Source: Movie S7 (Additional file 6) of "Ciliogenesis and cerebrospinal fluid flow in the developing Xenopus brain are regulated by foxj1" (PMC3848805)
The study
The authors map ciliated cells in the developing brain of Xenopus laevis tadpoles, film CSF movement, and knock down foxj1, a transcription factor gene for motile cilia, with a morpholino (MO) injected into dorsal blastomeres at the four- to eight-cell stage.

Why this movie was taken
It compares bead movement at the dorsal roof of the fourth ventricle in anaesthetised stage 46 tadpoles. Three stacked panels: co (uninjected, top), coMO (control morpholino, middle), foxj1MO (bottom). Bright spots are 1 µm fluorescent beads injected into the ventricle; cilia and tissue are not labelled. Anterior (a) is left, posterior (p) right. The movie opens and closes with a maximum projection of all frames (white tracks). In between, each frame merges 20 consecutive raw frames coloured red to green, green being the current bead position. The sequence plays in real time, then again at one fifth speed. Recordings were made at 175 frames per second; no clock or scale is given.

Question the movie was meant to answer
How do beads move in each of the three conditions, and does the movement differ between them?

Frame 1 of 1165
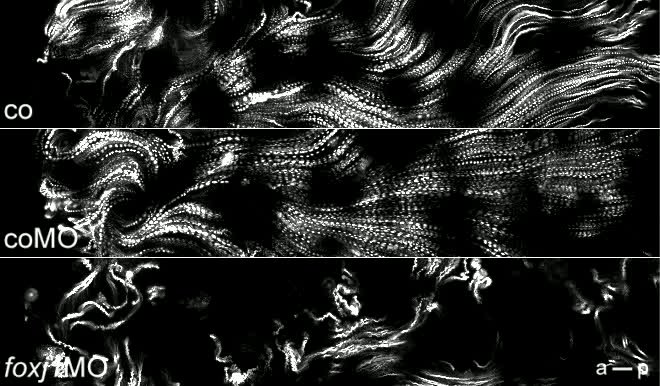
The fourth ventricle is a fluid-filled hindbrain cavity, and its thin roof is lined by ependymal cells. In ciliated brain ventricles generally, motile cilia on these cells beat in a shared direction and drag the nearby CSF along the wall, while heartbeat and body movement can also stir the fluid. Foxj1 switches on genes needed to build motile cilia, so its knockdown tests how much of the flow along the roof depends on them; the control morpholino tests for effects of injection itself. The cilia are unlabelled, so the beads report only the fluid's response.

This opening projection sums the whole recording, so it shows paths but not direction. In both controls, CSF carries beads in long, neighbouring streams, mostly along the anterior–posterior axis, with curved, swirl-like paths anteriorly. Many tracks break into separate dots, meaning that beads moved appreciably between exposures. In the foxj1 morphant, tracks are sparser, shorter and often tangled, and look more continuous, which suggests slower, less organised transport. Some smooth, bundled paths remain, so the fluid is not wholly still; residual cilia, flow from elsewhere or passive drift could explain them. Dark areas may simply lack in-focus beads, so they do not prove stagnant fluid.

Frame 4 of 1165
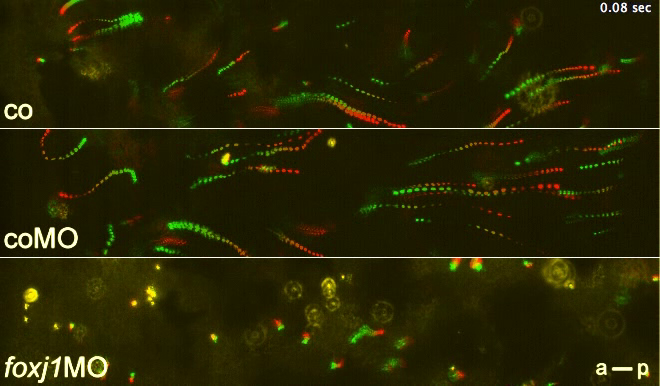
CSF along the roof in both controls is being driven steadily forward, from posterior toward anterior. Within each roughly 0.11 s window, most beads in the middle and posterior roof trace long dotted paths whose latest positions lie anteriorly. At the anterior end the flow turns back, and in the control morphant it does so in two opposite senses: one bead enters from the side, hooks round the front and heads posteriorly, while another sweeps posteriorly and then curves the other way, its steps shortening as it bends. Uninjected beads there also head back posteriorly. This suggests local recirculation, probably where the ventricle wall deflects the stream. Such fast, directional transport fits coordinated ciliary beating, although this window is too short to judge any heartbeat contribution.

In the foxj1 morphant, beads barely shift over the same window. Many hold position, and others make only short steps, mostly anterior or crosswise along the middle of the roof. Weak flow is the likely cause, but fully stationary beads may be stuck to tissue, as a few seem to be in controls too.

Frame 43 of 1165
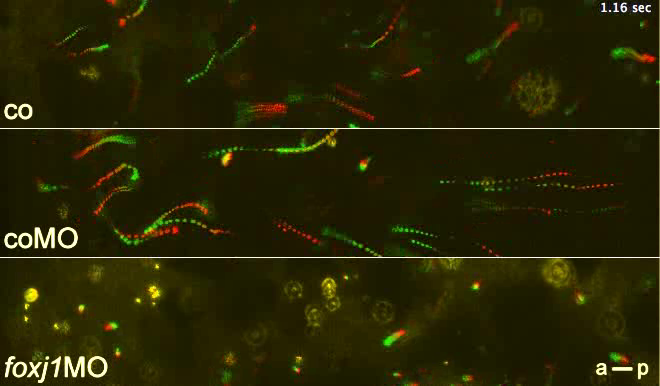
The roof of both controls keeps CSF moving anteriorly for more than a second. Bead numbers in focus vary, but those along the middle and posterior roof keep making long anterior runs, with no clear reversal or pause. Continuously beating cilia would explain this better than a back-and-forth pulse, although heartbeat could still modulate the speed. At the anterior end of the control morphant, successive beads repeat the hooked and looping paths, so the recirculation persists there. One bead nearby only jiggles in place while others stream past, so it is probably tethered to the wall.

In the foxj1 morphant, many beads, including defocused ones, never leave their positions and are probably attached to tissue. The free ones still share a direction: most along the middle of the roof creep anteriorly, while those at the anterior end move crosswise or back posteriorly, as the control beads do there. One drifts anteriorly over most of the interval, covering in nearly a second about what the faster control beads cover in a single 0.11 s window. Weak transport therefore remains, perhaps from residual cilia or neighbouring flow; random diffusion would not give such sustained, aligned paths.

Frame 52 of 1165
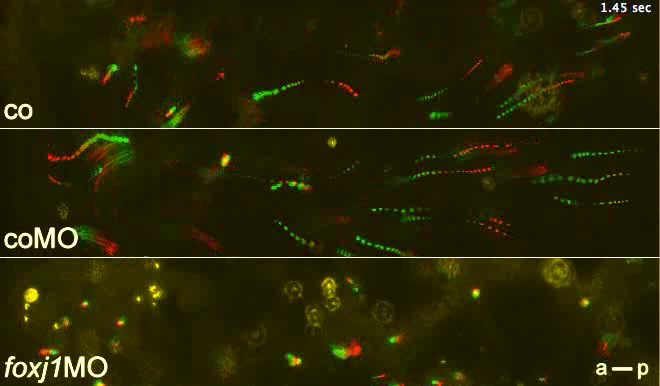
At the anterior end of the control morphant, CSF circulates in a real vortex, and beads can now be followed round much of it. Beads riding the anterior-bound stream turn across the front of the field and head back posteriorly. Late in the interval a bright bead enters from the opposite side, hooks round the front in the opposite sense and swings into the same posterior-going flow. Probably the wall diverts the incoming fluid and cilia sustain the return; the beads cannot separate these two causes. Behind the vortex, long anterior runs continue without interruption.

In the uninjected tadpole, neighbouring anterior beads move crosswise in opposite directions along short paths, while a mid-roof bead takes shorter steps as it moves forward. CSF therefore seems to slow and shear where the stream meets the turning fluid.

In the foxj1 morphant, one mid-roof bead creeps anteriorly throughout these 0.29 s and most other free beads there step the same way, while a few anterior ones edge posteriorly and many others stay put. Weak local transport persists with a shared direction along the middle of the roof, but no comparable vortex appears.

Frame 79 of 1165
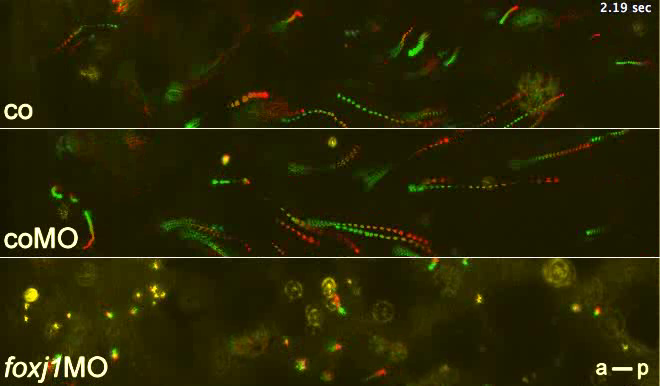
CSF in both controls keeps streaming anteriorly for another 0.74 s, and the control morphant's vortex persists: beads still curve posteriorly on one side, and one now crosses the front of the field. This continued circulation favours steady driving, though cilia remain unlabelled.

The uninjected tadpole also has hooked anterior paths. Just behind them, what is probably one bead stalls, rocks slightly posteriorly and anteriorly, then moves off anteriorly. It may have sat in a slow zone between opposing flows or been briefly held at the wall. The control morphant's stationary bead wobbles back and forth without leaving, strengthening the idea that it is tethered and buffeted by fluid or cilia.

In the foxj1 morphant, free beads along the middle of the roof creep mostly anteriorly, a few crosswise, while those at the anterior end mostly edge posteriorly. Near the posterior end, one creeps anteriorly by only a few bead widths. Weak transport therefore survives in more than one place with a direction set by position, as in the controls, but without their speed; residual cilia are one possible source.

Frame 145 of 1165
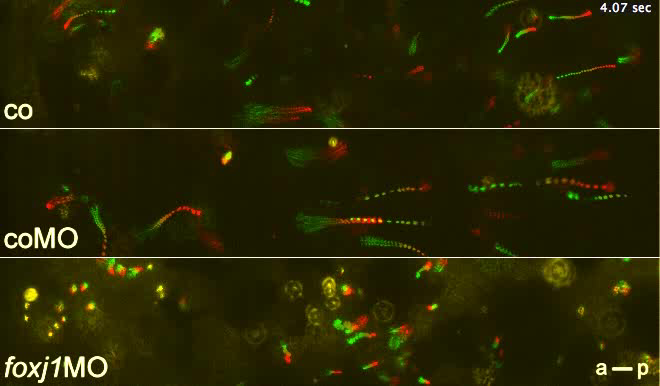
CSF in both controls keeps circulating for another 1.9 s without a visible pause or reversal, further favouring steady driving over a pulse. The control morphant now shows how its vortex closes: one bead moves posteriorly on the return side, then bends toward the anterior-bound stream. Successive beads in that stream arch forward along similar paths. The tethered bead's oblique wobble lengthens, then shortens, with no net travel, so local forcing or the freedom of its attachment probably varies. In the uninjected tadpole, a bead near the anterior hooks advances little late in the interval, as expected in the slow zone.

In the foxj1 morphant, more mobile beads are visible by the end, especially mid-roof. Their steps remain short, but most point anteriorly and several beads run side by side, with only a few crosswise or posterior, so the weak flow there is aligned. The rise in number probably reflects beads drifting into focus rather than recovering flow. Some anterior beads that looked fixed have rearranged, so not all were attached; others remain truly stationary.

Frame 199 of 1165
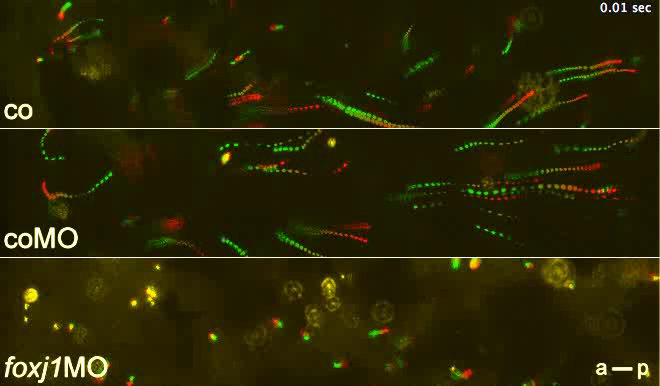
CSF in both controls is driven in the same pattern to the end of the real-time pass at about 5.5 s, with no visible pause or reversal, which suggests sustained ciliary forcing. In the control morphant, two beads travel side by side along nearly the same arched path, so the stream's shape comes from the flow, not from individual beads. In the uninjected tadpole, a cluster of beads enters posteriorly and moves anteriorly in parallel, slanting paths, showing coherent transport across neighbouring fluid.

In the foxj1 morphant, the mid-roof group of mobile beads thins out while the remaining steps stay short and mostly anterior, which fits beads leaving focus and argues against a flow recovery. One anterior bead blurs into a widening disc with little sideways travel, so it is probably drifting in depth.

The clock has now reset to 0.01 s for the slowed replay, so the new bead positions are not a response. A control-morphant bead takes longer steps as it leaves the anterior turn posteriorly, speeding up into the vortex's return side.

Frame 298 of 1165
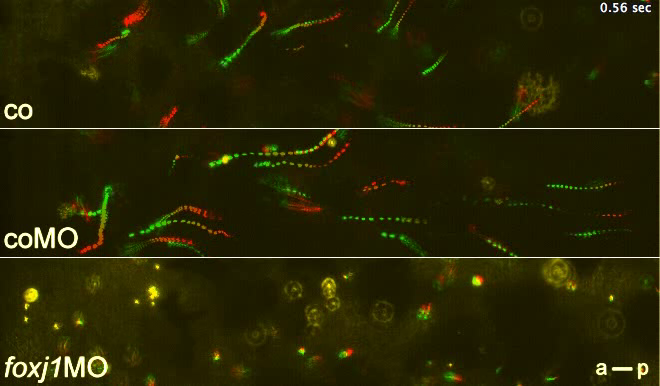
This slowed replay covers the first 0.56 s of the recording again, so it resolves earlier motion rather than adding new behaviour. In the control morphant, CSF follows fixed local streamlines: beads entering the stream beside the tethered bead repeatedly take the same bent path, crosswise and then straight anteriorly. Just ahead, a small bead lingers for about 0.3 s before starting to move away, while others run past quickly. It probably sat in slow fluid between the stream and vortex, though brief attachment is possible.

In the uninjected tadpole, a mid-roof bead takes progressively shorter steps and blurs as it moves anteriorly. CSF may be turning in depth there as well as slowing.

In the foxj1 morphant, one mid-roof bead needs roughly 0.27 s to advance about half as far as many control beads travel in 0.11 s. Another drifts crosswise and slows beside a neighbour that barely moves, but most free mid-roof beads head anteriorly. The remaining transport is thus weak and uneven in speed, yet keeps the controls' direction along the middle of the roof.

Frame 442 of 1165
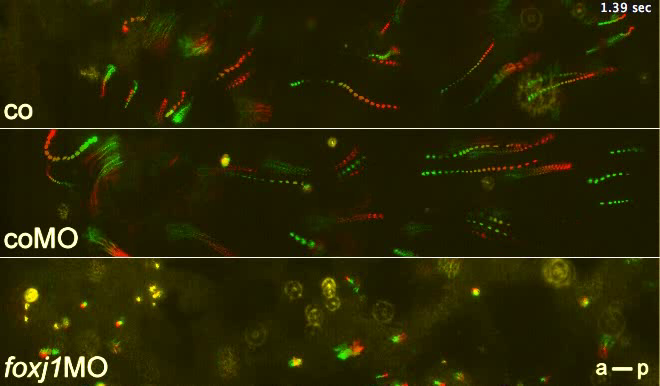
This stretch of replay (0.56–1.39 s) shows that the control morphant's anterior circulation is fed from two sides. Beads in the anterior-bound stream turn across the front and head posteriorly around a core with few beads. Near 0.9–1.0 s and again at the end, beads enter from the opposite side, follow the front and swing posteriorly, turning in the opposite sense. The two opposed turns meet in a shared return flow, shaped by the wall, local ciliary beat direction or both.

In the uninjected tadpole, neighbouring anterior beads again move crosswise in opposite directions, while mid-roof CSF curves anteriorly.

In the foxj1 morphant, one mid-roof bead drifts anteriorly throughout these 0.83 s, its steps lengthening late, yet covers less than some control beads do in 0.11 s. Most other free mid-roof beads head the same way, while those at the anterior end edge posteriorly or crosswise. Residual transport is therefore weak and patchy in speed but not random in direction; a few remaining cilia, or flow driven from elsewhere, could produce this.

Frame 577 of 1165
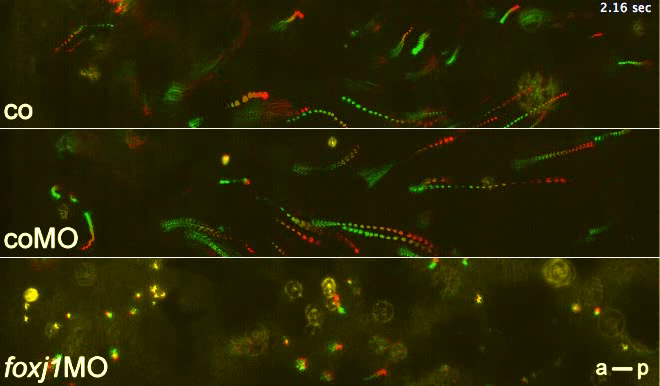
This replay stretch (1.39–2.16 s) shows how one place in the uninjected tadpole holds and releases a bead. The bead runs anteriorly in a shallow arch, brakes sharply near 1.7 s and then, for roughly a third of a second, rocks posteriorly, anteriorly and posteriorly again over about its own length, before leaving anteriorly with lengthening steps. This appears to be the stalled bead noted earlier. Rocking on the spot suggests brief contact with the wall or its cilia, or local oscillating flow, more than a merely slow pocket. Its image shrinks and dims as it departs, so a change in depth into faster fluid probably helps to free it.

In the control morphant, the two opposed anterior turns recur. Near 1.9 s, beads on both sides swing posteriorly within one window, strengthening the case for a shared return flow. Behind them, anterior transport continues.

In the foxj1 morphant, most free mid-roof beads make short anterior steps while some drift crosswise, and beads at the anterior end mostly edge posteriorly. Residual flow thus remains slow but keeps a consistent local direction, as expected if too few cilia drive the fluid, or if it is dragged from elsewhere.

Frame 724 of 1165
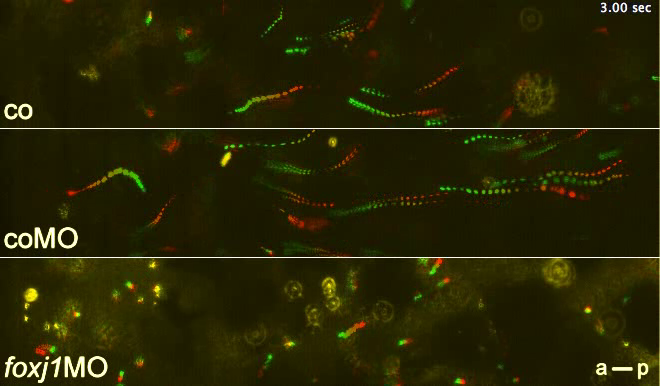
The anterior recirculation in the control morphant carries CSF in opposite directions within a narrow space in this replay (2.16–3.00 s). Near 2.30 s, two beads head posteriorly side by side while neighbours run anteriorly, so the fluid between them must be sheared. Near 2.72 s, two beads swing posteriorly from the front along parallel arcs, and at 3.00 s another arches posteriorly and bends back toward the incoming stream. The tethered bead's oblique wobble lengthens again, while a bead passes across its position and moves away anteriorly.

In the uninjected tadpole, another anterior-bound bead shortens its steps at 3.00 s close to where the earlier bead stalled. CSF probably slows there repeatedly, although this bead does not stop or rock, so the earlier stall may still have involved contact with the wall.

In the foxj1 morphant, one mid-roof bead moves anteriorly unusually fast for this panel, yet covers only about a third of the distance of the slowing control bead. Most other free mid-roof beads also step anteriorly, only more slowly. Residual drive is therefore uneven in strength, perhaps from scattered cilia that escaped the knockdown.

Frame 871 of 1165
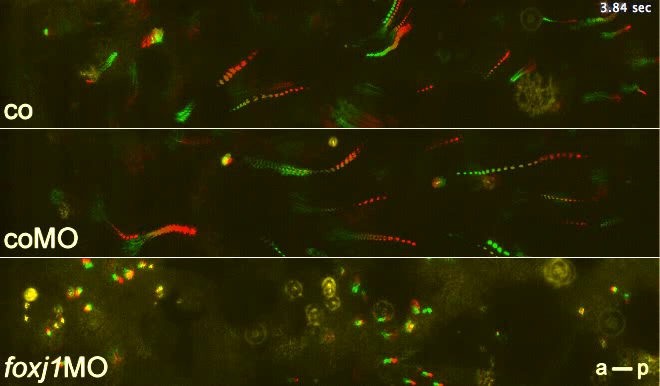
CSF in the control morphant keeps circulating through both opposed anterior turns (3.00–3.84 s of the replay). Near 3.2 s a bead enters from the side opposite the main inflow and rounds the front; by about 3.4 s it swings posteriorly and bends back toward the incoming stream, and a second bead hooks round in the same sense. Meanwhile another arches in anteriorly with the main stream. Near 3.5–3.6 s beads from both turns converge in the return flow, and inflow, turn and return appear within one 0.11 s window. The tethered bead's oblique wobble shrinks without releasing it, so local forcing or its attachment varies while the vortex persists.

In the uninjected tadpole, what is probably one bead arrives anteriorly near 3.4 s, then barely moves for about 0.4 s, well ahead of the earlier slow pocket. It may sit in a vortex core or be briefly attached. Posteriorly, neighbouring beads still run anteriorly in parallel.

In the foxj1 morphant, nearly all free mid-roof beads now step anteriorly, several in file or side by side, though each step remains a small fraction of a control run. Residual flow forms a slow, narrow stream there rather than a roof-wide one.

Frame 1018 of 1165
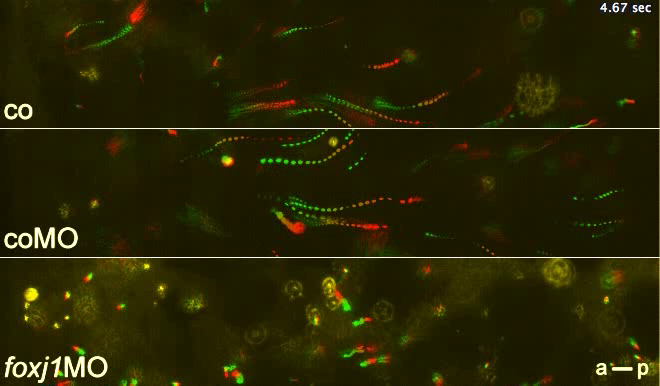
CSF in both controls streams anteriorly throughout this replay stretch (3.84–4.67 s), and the control morphant shows that its speed varies sharply over short distances. Near 4.26 s a large, defocused bead or clump moves in from the side, then creeps anteriorly until 4.67 s while neighbours race past or across it. A small bead beside the return flow likewise shifts only slightly from about 4.2 s. Because a free particle is carried at the local fluid speed, both probably lie in slower layers or brush the wall. Near 4.3 s beads hook round the front from both sides and swing posteriorly, so the opposed turns persist.

In the uninjected tadpole, what is probably the lingering anterior bead stays near its site until about 4.4 s and is gone by 4.67 s. That argues against permanent attachment. Nearby beads then move in opposite directions, outlining the anterior turn.

In the foxj1 morphant, more mid-roof beads step near 4.12 s. Most head anteriorly with a few crosswise or posterior among them, while anterior-end beads mostly move posteriorly. Residual flow is still slow, but its directions resemble those of the controls.

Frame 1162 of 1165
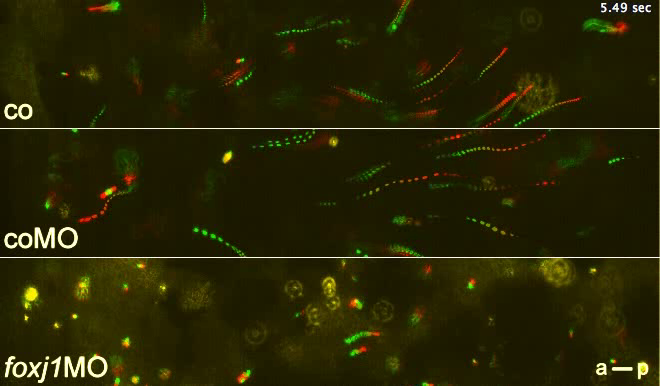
CSF keeps its steady circulation in both controls to 5.49 s, the end of the same recording seen in the real-time pass. In the control morphant, beads arch anteriorly in parallel at 4.81 s, turn at the front and, by 5.35 s, swing posteriorly on the return side. The large, slow particle has left its site by 4.81 s, so it was not permanently attached. The tethered bead still wobbles in place.

In the uninjected tadpole, the posterior cluster travels forward along slanting, parallel paths, while anterior beads move crosswise or posteriorly.

In the foxj1 morphant, one mid-roof bead makes a sustained anterior step near 5.49 s, roughly a third of a long control run. A neighbour runs parallel to it with a shorter step, and most other free mid-roof beads also edge anteriorly, but no fast, roof-wide stream forms.

Because the control morphant retains strong flow, injection alone does not explain the deficit. Foxj1-dependent motile cilia probably drive most roof transport, although cilia are unseen and each panel shows a single recording.

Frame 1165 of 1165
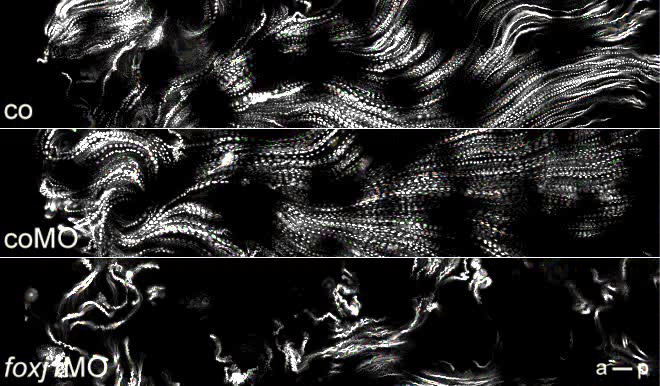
Nothing new happens in the fluid after 5.50 s. This closing projection sums the same recording, and the directions seen earlier now make its paths readable. In both controls, CSF runs anteriorly along broad neighbouring streams into anterior turns. The control morphant's curved tracks bend around dark cores, which fits opposed turns feeding a shared return flow.

In the foxj1 morphant, several mid-roof paths lie side by side along a slanting bundle, made by beads that crept anteriorly at about a fifth of control speed or less. At the anterior end, winding and looped paths come largely from beads moving posteriorly, so the slow flow retains part of the controls' layout. Patches of residual cilia that still share a beat direction could explain this, but so could slow circulation driven from elsewhere. Beads that held still are faint or missing here, probably because constant signal was removed. Track-poor areas in this tadpole also tend to match fixed dark patches, probably pigment cells above the roof, so they are not necessarily empty of beads.

Overall, the contrast fits foxj1-dependent cilia supplying the fast, roof-wide transport, with only slow local motion left after knockdown.

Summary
In ciliated ventricles generally, ependymal motile cilia beat together and drag CSF along the wall; in Xenopus tadpoles the fourth-ventricle roof carries polarised multiciliated cells and the flow does not depend on the heart (PMC7731788). Here the cilia are unlabelled, so beads report only the fluid. In both controls, CSF runs from posterior to anterior along the roof throughout the 5.5 s recording, with no visible pause or reversal, which favours steady ciliary driving over a heartbeat pulse. Forward flow along the dorsal side matches earlier bead tracking in Xenopus (PMC3350447). Anteriorly the stream turns. In the control morphant, beads repeatedly circle a vortex, and an opposed turn feeds the same posterior return flow (from the start and near 0.9, 1.4, 1.9, 3.3 and 4.3 s). In the uninjected tadpole, fluid shears and slows near the turn: what is probably one bead stalls near 1.7 s, rocks in place, then moves on.

In the foxj1 morphant, many beads stay fixed throughout and free beads take short steps. These steps are nevertheless ordered: most mid-roof beads creep anteriorly, and most anterior-end beads edge posteriorly or crosswise, but no fast, roof-wide stream forms. The slowed replay repeats the same recording, so its changes are not new responses.

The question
Beads in both controls travel fast, in long neighbouring anterior streams with anterior recirculation. Free foxj1-morphant beads move at roughly a fifth of that speed or less, if the panels share a magnification, over short distances; mid-roof they keep the controls' anterior direction, while posterior-end steps are mixed. The main difference is therefore speed and extent more than direction. It is clear in frames 79 (2.19 s), 298 (0.56 s) and 871 (3.84 s), and in the projections (frames 1 and 1165). Similar strong flow in the two controls argues against an injection effect.

The movie therefore answers the descriptive question clearly for these recordings. It answers the cause only partly: loss of foxj1-dependent cilia is the likely explanation, but cilia are unseen, each condition shows one recording, and no scale allows absolute speeds.

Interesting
1. The control morphant's paired, opposed anterior turns could mix or retain CSF locally. I am confident of both, because each recurs through the recording and an untreated tadpole in another movie of the study also has opposed anterior whirls. Imaging several depths while mapping ciliary beat direction would separate wall deflection from local ciliary driving.

2. The foxj1 morphant keeps weak flow with part of the control layout. Scattered cilia that escaped the knockdown and kept their polarity, or circulation driven from elsewhere, such as return flow for posterior transport along the floor, could explain it. I am confident of the motion, not its source. Counting cilia with acetylated-tubulin staining, imaging their beat and briefly stopping the heart would discriminate.

3. One control-morphant bead wobbles obliquely for seconds without leaving, with varying amplitude and no clear single rhythm here. It is probably tethered and pushed by cilia or fluid, and so might report local beating. My confidence is moderate for tethering, low for a ciliary cause. Because each displayed frame merges 0.11 s, its frequency should be measured in the raw 175 frames-per-second data and compared with that of labelled cilia.

